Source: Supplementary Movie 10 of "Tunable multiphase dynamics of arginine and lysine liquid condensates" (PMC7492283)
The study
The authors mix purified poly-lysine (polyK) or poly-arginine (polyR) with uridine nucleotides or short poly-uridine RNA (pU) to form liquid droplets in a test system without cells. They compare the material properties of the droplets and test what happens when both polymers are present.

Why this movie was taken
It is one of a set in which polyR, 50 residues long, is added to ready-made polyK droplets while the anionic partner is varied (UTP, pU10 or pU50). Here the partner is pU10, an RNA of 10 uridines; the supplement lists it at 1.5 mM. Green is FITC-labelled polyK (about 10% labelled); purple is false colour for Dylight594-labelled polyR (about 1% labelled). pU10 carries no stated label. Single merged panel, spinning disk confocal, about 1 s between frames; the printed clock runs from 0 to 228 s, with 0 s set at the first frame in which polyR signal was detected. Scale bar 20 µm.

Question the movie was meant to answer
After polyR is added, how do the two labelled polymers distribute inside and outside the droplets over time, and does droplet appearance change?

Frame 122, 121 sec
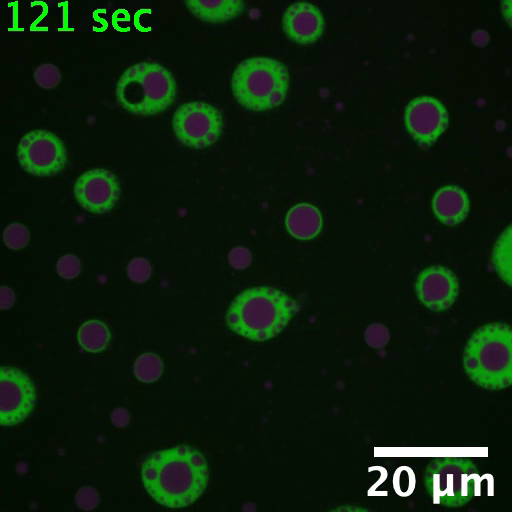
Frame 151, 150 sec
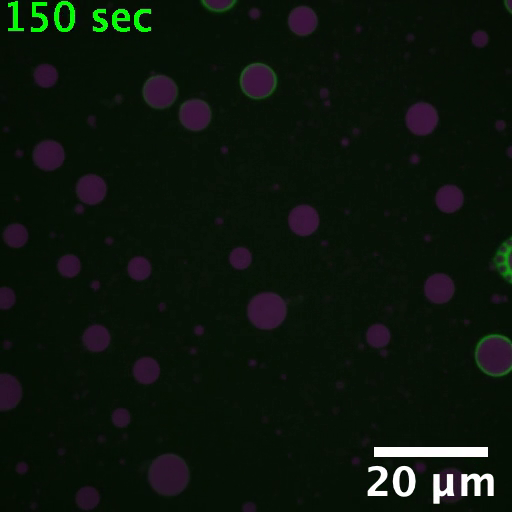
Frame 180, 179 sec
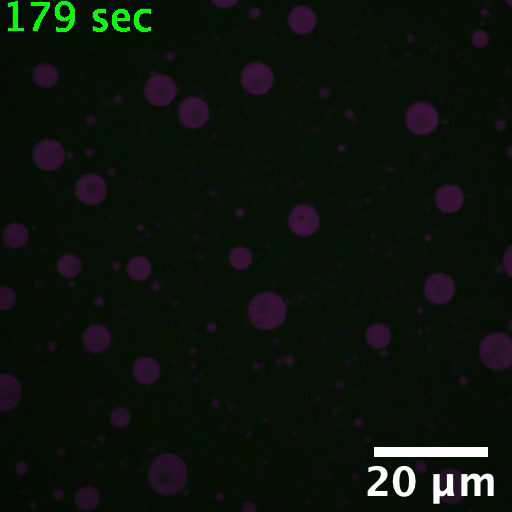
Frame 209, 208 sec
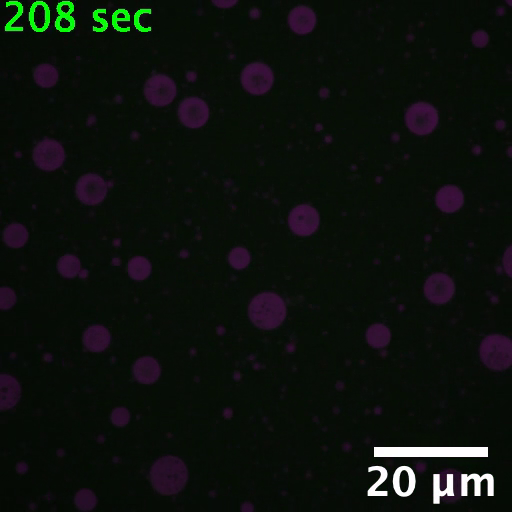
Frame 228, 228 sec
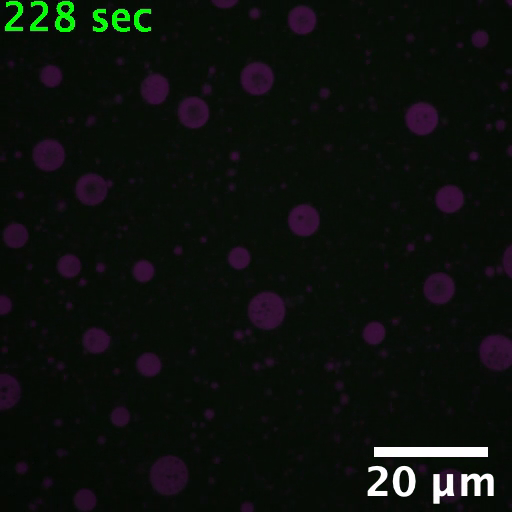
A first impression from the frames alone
Converted polyR droplets slowly develop a dim centre that then vanishes abruptly in some. Frames: about 10 to 20 s after polyK loss, diffuse regions with less polyR signal deepen over tens of seconds, while the smallest droplets stay even. In several, the patch disappears within a few seconds (central about 184 s, upper-right about 213 s) with no change in width, leaving small dark spots. Inference: build-up and sudden release suggest dilute solution collecting under or inside the droplet, perhaps expelled as the polyR/RNA network compacts or swells osmotically. Partial lift-off from the glass, leaving a thin solution-filled gap, is another option. Such slow hollowing and sudden collapse after apparent completion is not explained by the background.

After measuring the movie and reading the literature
Converted droplets dim centrally, some snap back
In one movie, after arginine-polymer/RNA droplets have replaced the lysine-polymer droplets, about half of the measured droplets (10 of 20) slowly grow a clearly dim centre, and in four of those ten the dimness is lost abruptly before the movie ends; the cause could not be tested.

The cause of this effect is untested: there is no z-stack or image of the glass surface, and only one pU10 movie, so neither mechanism nor repeatability can be settled here.

What is seen is clear. PolyR added to polyK-pU10 droplets forms a core in each, and the polyK shell dissolves. The published pU10 panel stops at 150 s with even purple droplets. Afterwards, 10 of 20 measured droplets develop a centre clearly dimmer than their surroundings (ratio below 0.90), six reaching 0.65-0.74, against noise of 0.005-0.019. Larger droplets dim more (Spearman -0.68); the smallest does not. Outer brightness falls by up to 7-9% in three droplets, far less than the centre.

Of the ten, three refill in place, one refills while sliding, and six are still dim at the end. Counting weakly dimmed droplets too, 5 of 20 refill in place, at frames 184, 192, 199-200, 209 and 214, in one or two frames, with width unchanged within 2%. No other measured droplet brightens at those frames. Dark spots are left; of three droplets checked, they stay fixed in one, partly in one, and rearrange in one.

The first reader missed 5 of 20 droplets that slide 2.5-4.8 px and narrow 5-10% as their centres brighten. Only one had been clearly dim, and one deeply dim droplet logged movement without refilling. Sliding may therefore be a separate event.

The likeliest reading, about 45%, is a shallow gap beneath a viscous droplet on the coverslip that closes suddenly. Against it, the patch is slightly greener than the ring in 10 of 10 droplets, not expected for plain outside solution unless it holds leftover polyK or the video compression leaks colour. An out-of-plane vacuole that pops remains a serious rival. The reader's trapped-solution and lift-off ideas are plausible; osmotic expulsion or network compaction is untested.

One usable UTP control, movie 8, shows no dim centre (21-34 unsaturated droplets per frame from frame 120, lowest ratio 1.01). Movies 6 and 7 are mostly saturated and pU50 never finishes inverting.

The paper reports buffer vacuoles during pU10 and pU50 inversion, but nothing read describes this later stage. The nearest work opened is PMC10275875, where vacuoles grow, burst and move DNA droplets; PMC9908939 shows dilute pockets in slowly relaxing condensates. What remains new is the late dim centre in finished polyR-RNA droplets and its abrupt loss in some: a modest new case of a known kind, which a z-stack could settle.

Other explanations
1. Internal vacuole out of the imaged plane that swells and pops. For: some droplets carried dark vacuoles earlier; buffer vacuoles are reported for this experiment; popping moves DNA droplets. Against: diffuse patch, no swelling seen before the 5 in-place refills. About 25%.
2. Syneresis or composition change in a slowly relaxing droplet. For: size dependence (Spearman -0.68), and 6 of 10 patches persisting. Against: does not by itself explain one-frame loss. About 12%.
3. Height change of single droplets relative to a fixed focal plane, uneven labelling, or compression. For: outer red also shifts at some jumps (42.3 to 45.6 in droplet 29; 49.2 to 45.8 in droplet 28), and edge slope drops in two sliders (11.2 to 9.2, 11.7 to 9.7); compression makes the patch blocky. Against: stationary refills keep outline and edge slope and occur one droplet at a time. About 12%.
4. Leftover polyK under the droplet. For: the slight green excess. Against: far below the polyK phase (87-103 grey levels). About 6% as a separate account.

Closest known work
Nearest opened: PMC10275875 (passages read). DNA nanostar droplets cut by enzymes grow vacuoles that burst, sometimes moving the droplet. Same: slow growth, sudden loss, motion in some. Differs: enzymatic source, resolved vacuoles, droplet swelling.
PMC9908939 (passages read): dilute pockets form in condensates when composition changes faster than the material relaxes, more in large droplets. Differs: discrete internal droplets, no snap.
PMC7492283 (source, passages read): vacuoles during pU10/pU50 inversion. Differs: earlier and, in the figure, in the polyK phase.
Abstract only, not opened: PMC4756681 (polylysine/DNA vacuolating in an electric field), PMC10582082 (liquid shells). PMC7560875 listed only.
Left as new: the late, size-dependent dim centre in finished polyR-pU10 droplets and its one- to two-frame loss in some. One search for film or dimple drainage under coacervates on glass returned nothing close.

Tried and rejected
Bleaching or field dimming as the whole cause (centre falls far more than ring). Keyframe, splice or global focus change for the refills (one droplet at a time; the frame-difference screen flagged only frame 16). Colour-matrix mismatch. First reader's 'no change in width': true for 5 in-place refills, false for 5 sliders. First segmentation found the scale bar and was discarded. Movies 6 and 7 as controls (saturated). Shell-loss/onset correlation (partly built in). Earlier reading that all sliders end a dim patch: withdrawn, only 1 of 5 was clearly dim.

